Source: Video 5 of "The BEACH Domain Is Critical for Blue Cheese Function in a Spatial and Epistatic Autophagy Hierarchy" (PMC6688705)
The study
The authors examine how Bchs, a large BEACH domain adaptor protein, relates to autophagy in Drosophila larval neurons, using mutants, drugs and imaging of primary neurons cultured from third-instar larval brains.

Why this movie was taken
It is probably the untreated (basal autophagy) condition, in complete culture medium at room temperature, for comparison with starved neurons and neurons transfected with Huntingtin. Neurons express, via elav-Gal4, GFP-bchs-1 (green, the longest Bchs isoform) and mCherry-Atg8a (red, a marker of late autophagic compartments). It is a live, deconvolved, single focal plane, two-colour overlay in one panel, one frame every 10 min; the printed clock runs from about 1 h 10 min to 4 h. Scale bar 10, presumably µm.

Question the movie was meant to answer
How are the green and red signals distributed in living neurons, where do they lie relative to each other, and does this change over time?

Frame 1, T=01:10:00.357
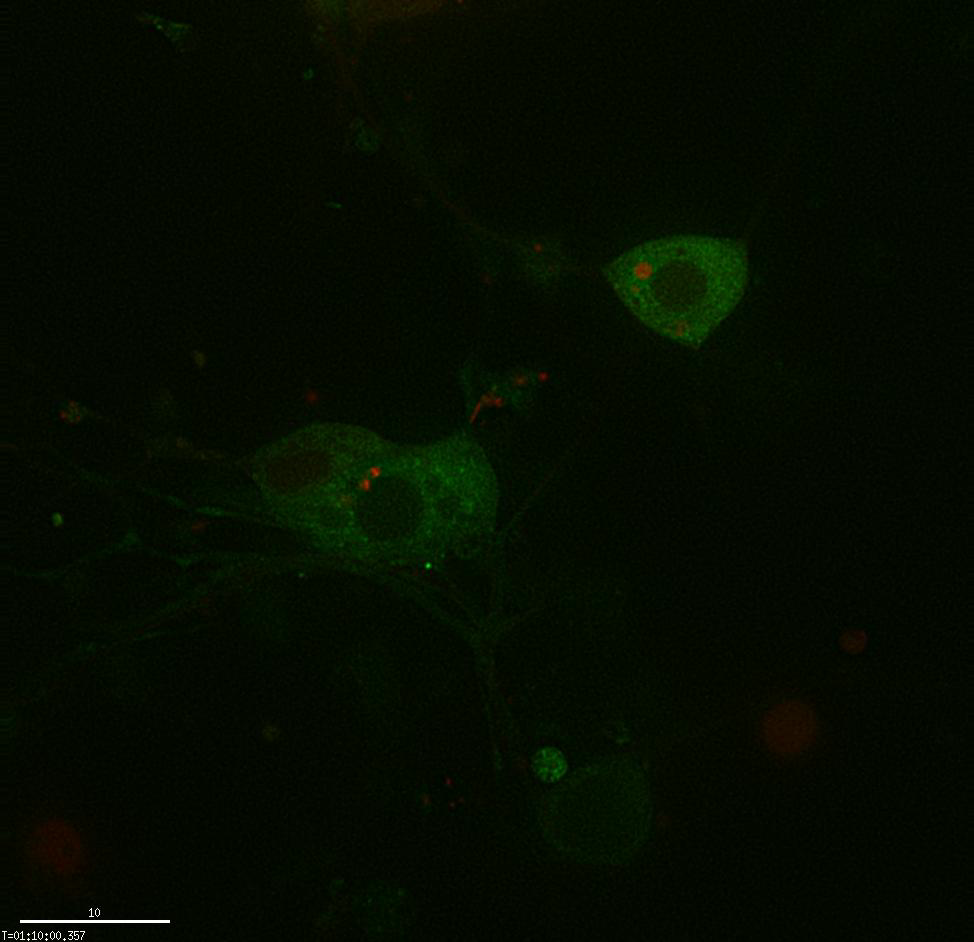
These cultured larval neurons are probably running basal autophagy in full medium: autophagosomes enclose cytoplasm and then fuse with lysosomes, which degrade the contents. Atg8a is lipidated onto the forming membrane, and because mCherry tolerates acid, mCherry-Atg8a also persists in late compartments and autolysosomes. Bchs is a large BEACH-domain adaptor; its human relative, ALFY, links aggregated protein to the autophagy machinery. The experiment asks whether Bchs is stationed on these compartments without added stress, or joins them only now and then.

At this point most GFP-Bchs-1 is cytoplasmic. It fills the somata as a fine-grained haze, is largely kept out of the nuclei and extends weakly into the neurites, so the protein is available along the processes too. Atg8a is instead concentrated in a few compartments per soma, near the nucleus. The largest, in the isolated angular neuron, is about 1 µm wide, a size that suits an autolysosome. None is clearly coated with Bchs, and the brightest Bchs punctum, at the lower edge of the paired somata, lacks obvious Atg8a. Just above that pair, a small Bchs-positive fragment or process holds an elongated Atg8a structure, possibly a tubule or a row of vesicles. One nucleus in the pair carries diffuse mCherry, probably unlipidated Atg8a. A single plane cannot exclude contacts above or below it.

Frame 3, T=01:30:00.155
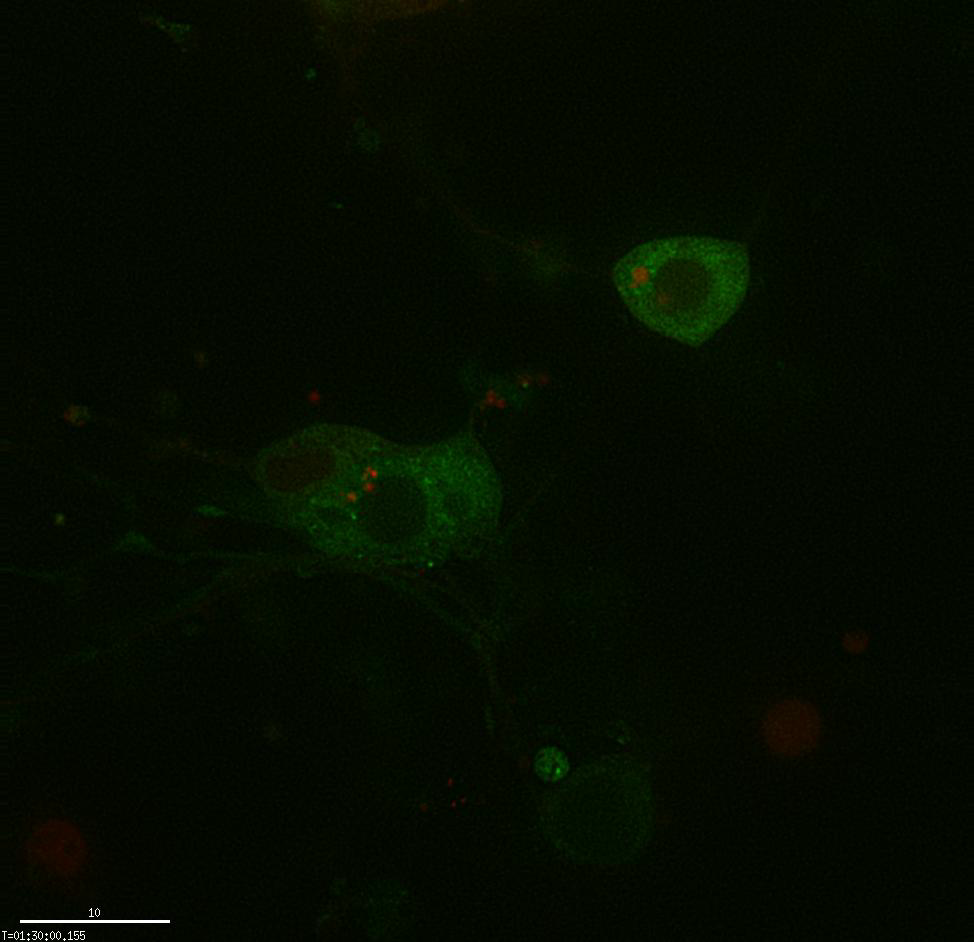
Bchs and Atg8a compartments are both remodelling, but as largely separate populations. GFP-Bchs-1 gathers into small puncta and disperses again: by 1 h 20 min extra spots appear in the paired somata, the isolated neuron and the small fragment, yet most have gone or shifted ten minutes later, while the one at the lower edge of the pair persists, dimmer. This suggests brief assembly from the cytoplasmic pool, although puncta could also be crossing the focal plane.

Atg8a compartments persist but rearrange. In the isolated neuron, the large one stays put with a smaller neighbour against it, perhaps docking, while the compartment near the soma's lower tip is probably in transit: one like it lies part-way along the soma margin at 1 h 20 min and beside the nucleus at 1 h 30 min, steps of about 1.5 to 2 µm. Beside the perinuclear pair in the joined somata, a third compartment that was already there, but faint, becomes sharp. The fragment's elongated structure gives way to compact puncta, favouring a row of vesicles or a tubule that broke up. There, one Bchs punctum now touches Atg8a; a single such contact could be chance.

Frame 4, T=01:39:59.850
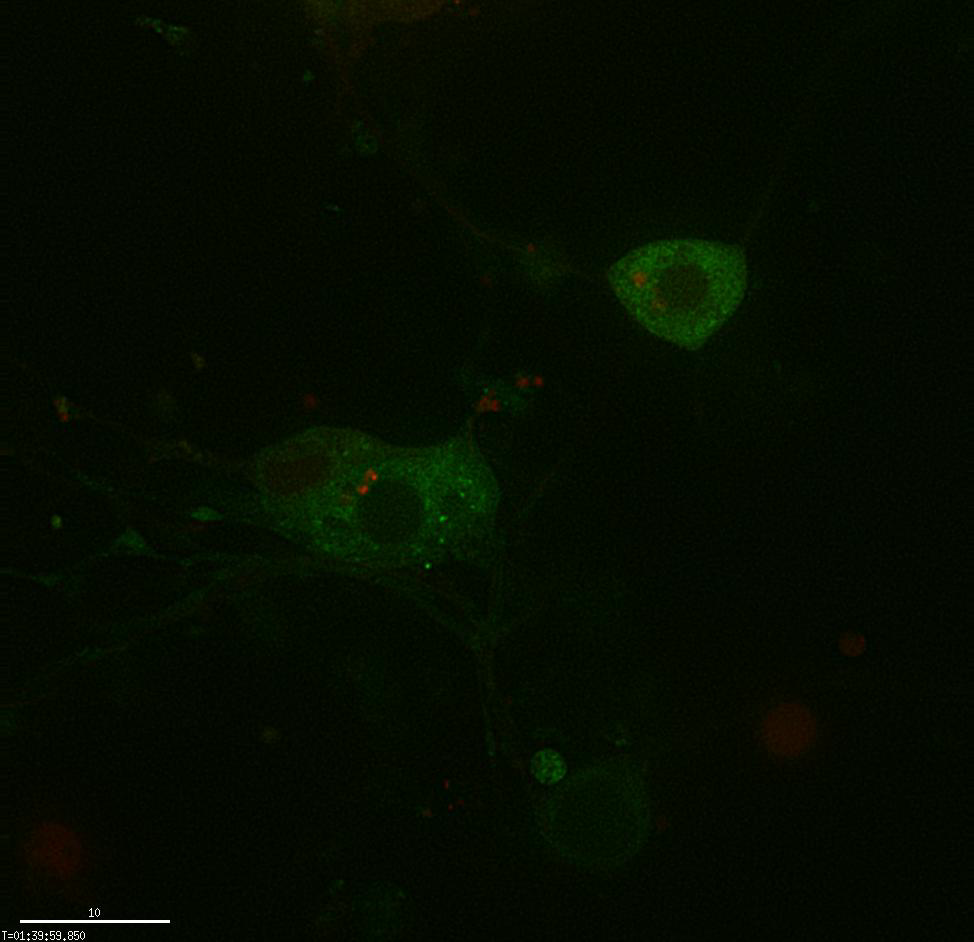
Bchs is gathering into puncta again in the paired somata, this time away from the autophagic compartments. Several distinct GFP-Bchs-1 spots now lie in the cytoplasm on the far side of the central nucleus from the Atg8a cluster, and none carries obvious mCherry. The lower-edge punctum persists, so Bchs assemblies seem to include both stable and short-lived ones. They may be small aggregates or endosomal vesicles; neither marker can tell, and some may simply have entered the focal plane.

The Atg8a compartments stay grouped beside that nucleus, two still sharp and the third fading, probably by drifting out of focus. In the isolated neuron, the large compartment looks smaller and dimmer and its close neighbour is no longer distinct. Fusion should have enlarged it, so defocus or separation is more likely, and the docking idea gains no support. In the fragment, Atg8a puncta remain but the earlier Bchs contact is gone, suggesting it was brief or coincidental.

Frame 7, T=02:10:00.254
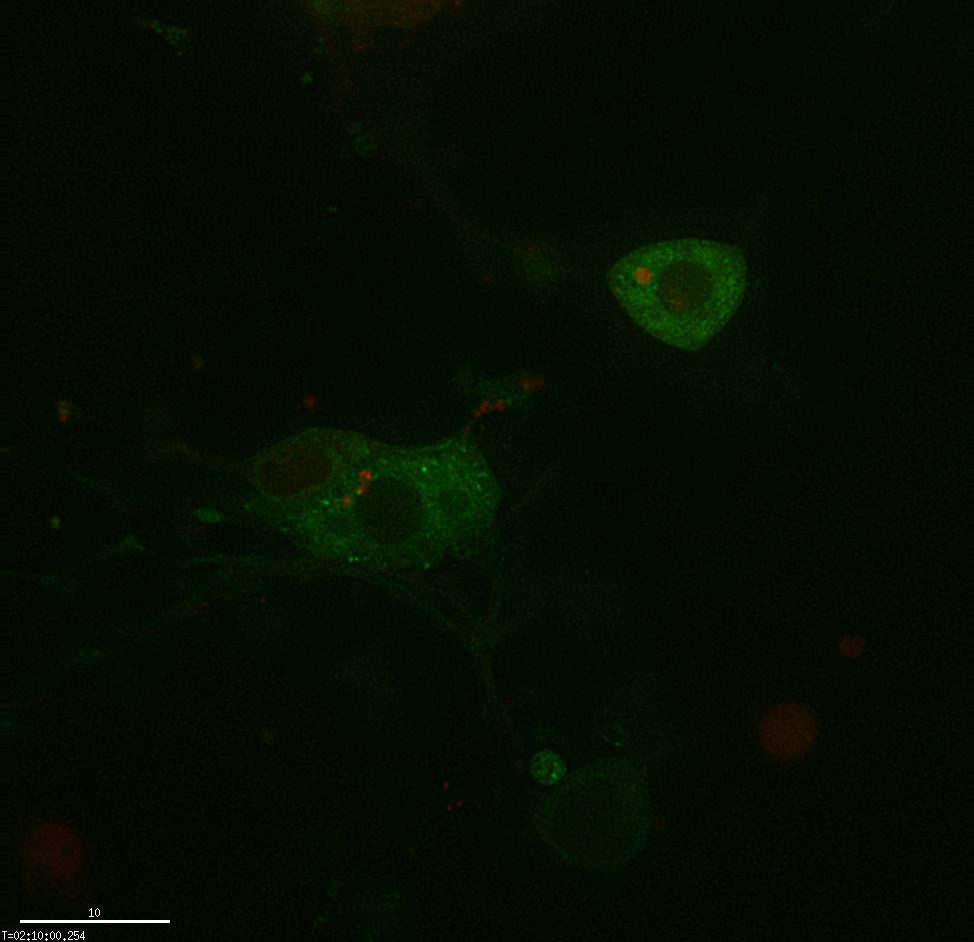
Bchs puncta keep turning over through the cytoplasm while the clustered Atg8a compartments stay in place, so the two still behave mostly as separate populations. In the paired somata, Bchs spots become more numerous on the far side of the central nucleus by 2 h, then thin out there as others appear on the Atg8a side. The long-lived lower-edge punctum finally dims, and two new ones appear about 5 µm away along the same soma margin, too far to show that it split or moved there.

One Bchs punctum now abuts the middle Atg8a compartment, and one briefly touched an Atg8a spot in the fragment at 1 h 50 min. Such contacts could be short adaptor visits or chance overlap. The cluster's upper compartment looks hollow, as expected if Atg8a sits on its membrane.

In the isolated neuron, the Atg8a spot that lay beside the nucleus has been inside the nuclear outline since 1 h 50 min. Having come from the cytoplasm, it is probably an organelle passing over or under the nucleus. The large compartment there is bright and full-sized again, and the cluster's third member has sharpened, supporting defocus rather than loss. With no obvious increase in Atg8a compartments, autophagy shows no sign of induction.

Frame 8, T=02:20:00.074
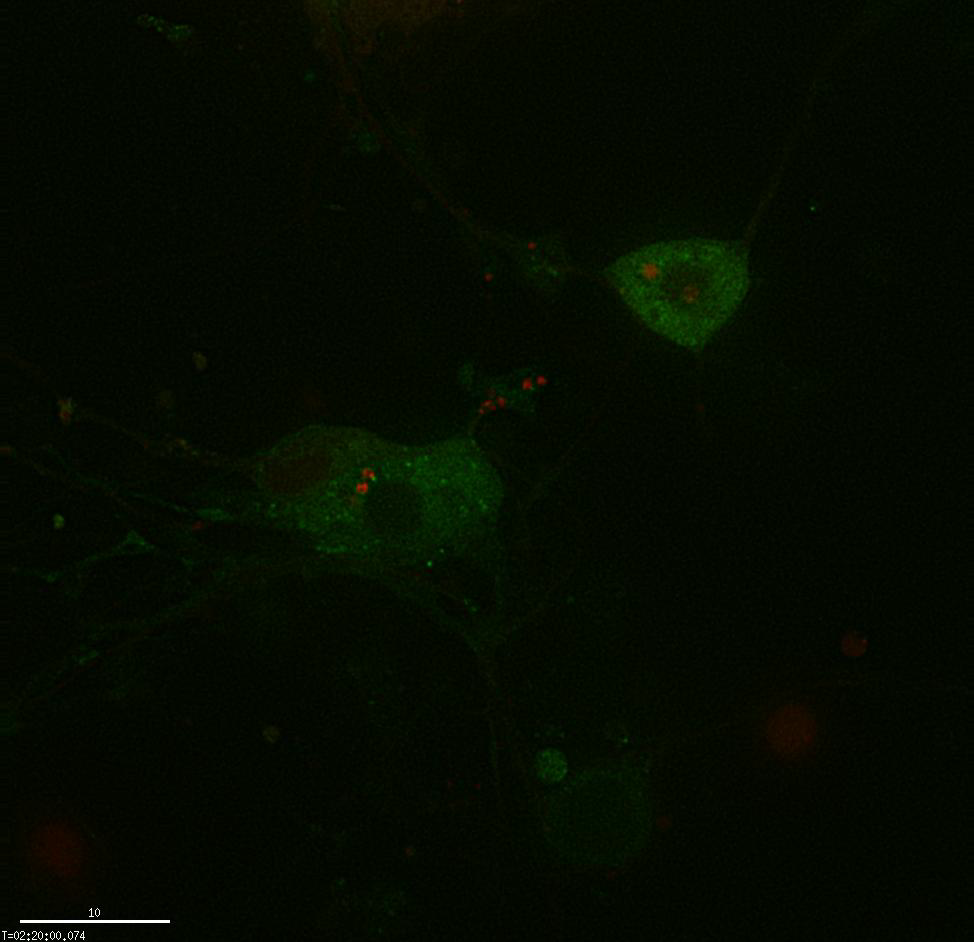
Bchs is again touching the autophagic cluster without coating it. In the paired somata, a GFP-Bchs-1 punctum now sits against the edge of the upper Atg8a compartment, while the middle one, touched ten minutes ago, shows no clear contact. Contact in successive frames, but at different members, fits brief adaptor docking slightly better than pure chance, though most Bchs puncta still lack Atg8a.

More neurites are now sharp, so the focal plane has probably shifted and newly visible structures need not be new. The process beside the isolated neuron contains small Bchs puncta and nearby, separate Atg8a spots, suggesting both machineries extend beyond the soma. In other neurons, autophagosomes form distally and travel back; no such transport is shown here. The fragment's Atg8a resolves into discrete puncta, favouring a row of vesicles over a tubule.

A bright Bchs punctum again lies at the pair's lower edge, so its earlier dimming may have been defocus, not dispersal.

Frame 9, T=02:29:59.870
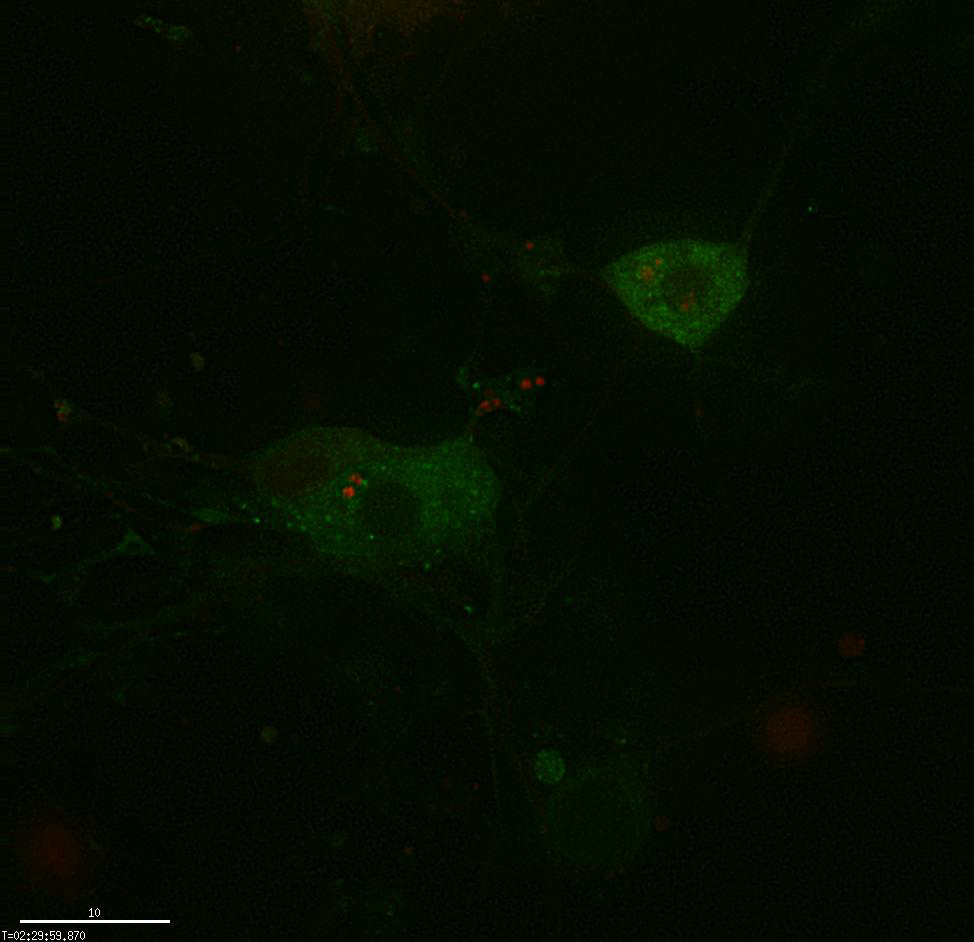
Bchs now appears to stay with an autophagic compartment rather than merely brush past it. In the paired somata, the GFP-Bchs-1 punctum at the edge of the upper Atg8a compartment is still there ten minutes later, although the two sharp compartments have moved roughly half a micrometre or more away from the central nucleus. If it is the same punctum, moving together favours a physical tether over chance overlap, and my "brief docking" may understate how long a contact can last. Bchs still marks only one side, which fits a local contact site or an adjoining vesicle better than a coat.

Most Bchs remains separate: new puncta lie below the nucleus and toward the neurite base, and others in the fragment sit apart from its Atg8a spots. In the isolated neuron, a small Atg8a companion again lies near the large compartment, which looks dimmer. Separation or refocusing could explain this; fission is not shown. Atg8a compartments remain few, consistent with basal autophagy.

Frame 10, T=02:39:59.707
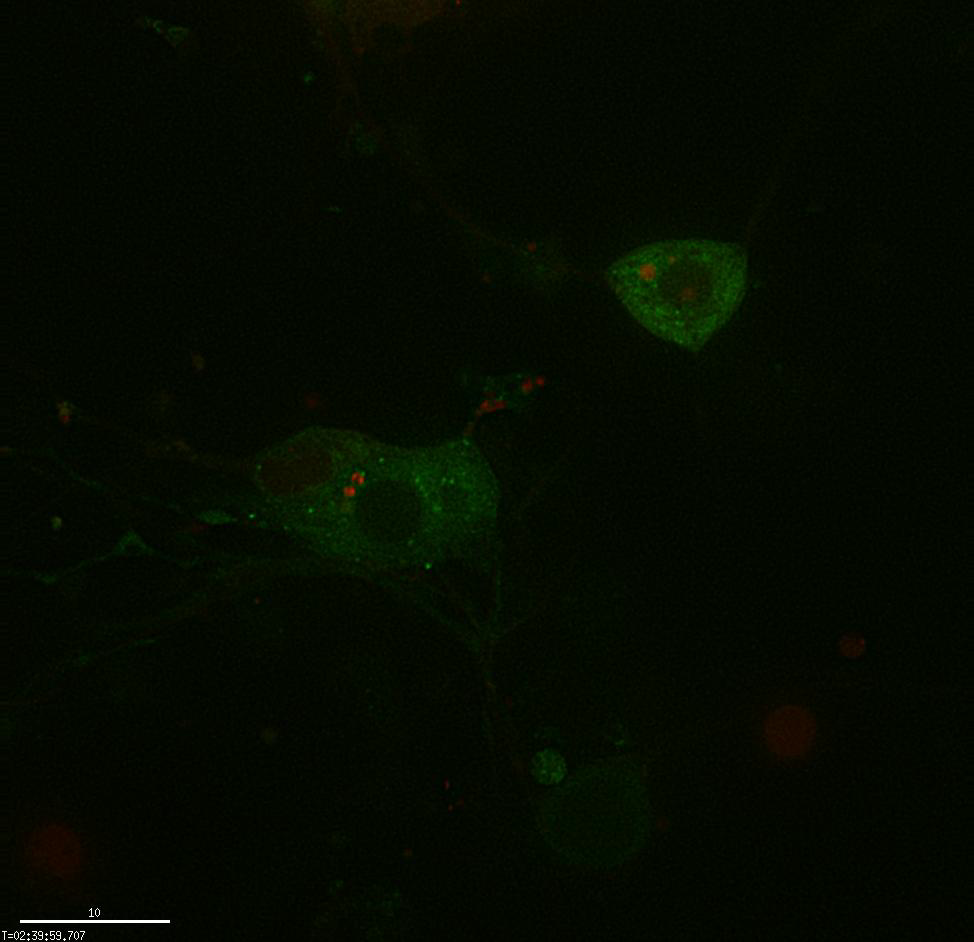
Bchs is at the upper Atg8a compartment for a third consecutive frame, but no longer at the same spot on it. In the paired somata, a small GFP-Bchs-1 punctum that lay on the side facing the central nucleus at 2 h 30 min now sits on the side away from the lower compartment, about 0.6 µm around the surface. That weakens a fixed tether: one punctum may have slid along the membrane, the compartment may have turned, or a second punctum may have replaced the first, and ten-minute sampling cannot tell these apart. The compartment's Atg8a now resolves into a broken ring, consistent with membrane labelling or several tightly packed vesicles.

Elsewhere Bchs shows no such preference. Puncta have reappeared on the far side of the central nucleus without Atg8a, and the lower-edge one persists. Neurites have partly left focus, so refocusing may contribute as well as new assembly.

In the isolated neuron, the large compartment is bright again and its small companion now lies farther away, arguing against imminent fusion. In the fragment, neighbouring Atg8a spots form an elongated structure again, with weak mCherry along the stalk toward the paired somata. The fragment may therefore be a process of that pair, but no transport is shown.

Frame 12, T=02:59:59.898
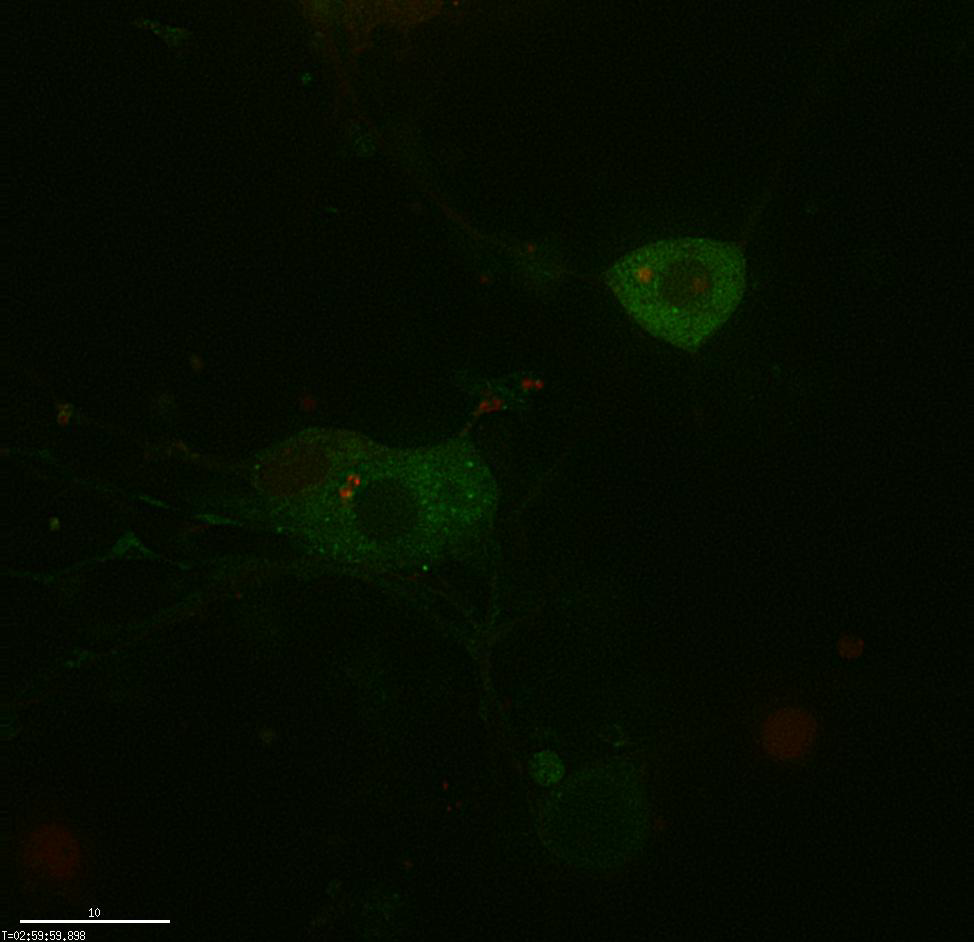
Bchs still samples the autophagic compartments locally rather than coating them, and its overlap may have switched partners. In the paired somata, the lower Atg8a compartment gains a small region of mixed GFP-Bchs-1 and mCherry signal by 2 h 50 min and keeps it at 3 h. The upper one is still a broken ring, but the punctum on its edge is no longer distinct, so that contact was probably not permanent. At this resolution, Bchs lying just above or below would look the same.

Free Bchs puncta turn over, but not all at one rate. In the fragment several appear at 2 h 50 min; most fade within ten minutes, while one stays in place about 0.4 µm from the edge of the lower Atg8a group, alongside it rather than on it. The lower-edge punctum of the pair also persists.

In the isolated neuron, the large compartment stays put without its small companion, with no enlargement to suggest fusion. The fainter mCherry spot within the nuclear outline shifts about 1 µm farther across it. Because a similar spot reached this place from the cytoplasm, an organelle overlying the nucleus is likelier than a nuclear accumulation. Atg8a compartments have not multiplied, so autophagy still looks basal.

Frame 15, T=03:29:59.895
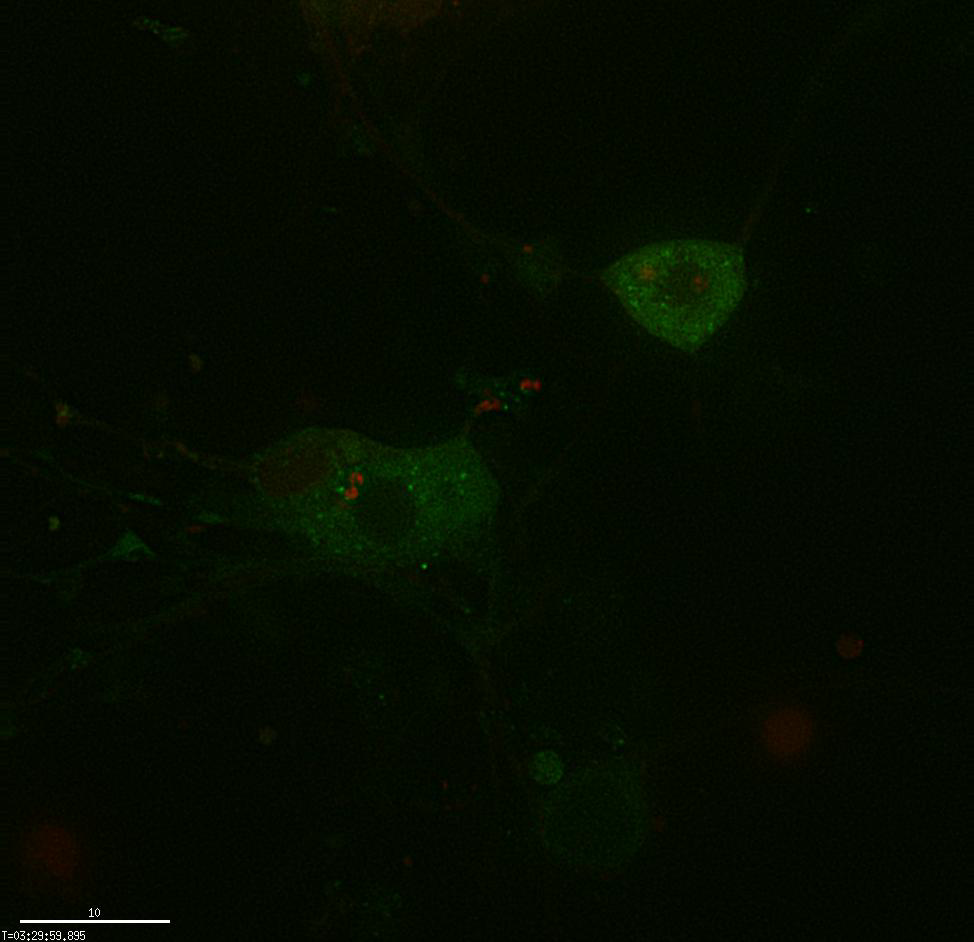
Bchs returns to the neighbourhood of the autophagic compartments without merging with them. In the paired somata, the mixed Bchs-Atg8a signal on the lower compartment is already gone by 3 h 10 min, so that overlap lasted under half an hour. By 3 h 30 min, new GFP-Bchs-1 puncta lie beside the cluster on the side facing the mCherry-filled nucleus. Both Atg8a compartments keep their curved, partly hollow outlines and seem linked by a thin bridge of mCherry, perhaps touching membranes; fusion is not shown.

Bchs assemblies differ in lifetime: a bright punctum beyond the central nucleus is prominent only at 3 h 10 min, whereas the lower-edge one persists. In the fragment, a Bchs punctum has now kept its place beside the lower Atg8a group in five successive frames since 2 h 50 min, joined by others between the groups. It stays about 0.4 µm from the Atg8a edge, so a tether, a neighbouring vesicle or simple confinement in a narrow space could hold it there.

In the isolated neuron, Bchs puncta become more numerous while the large Atg8a compartment fades. The mCherry spot over the nucleus brightens in the same frames, so bleaching is unlikely; defocus or turnover remains possible. Atg8a compartments still do not multiply.

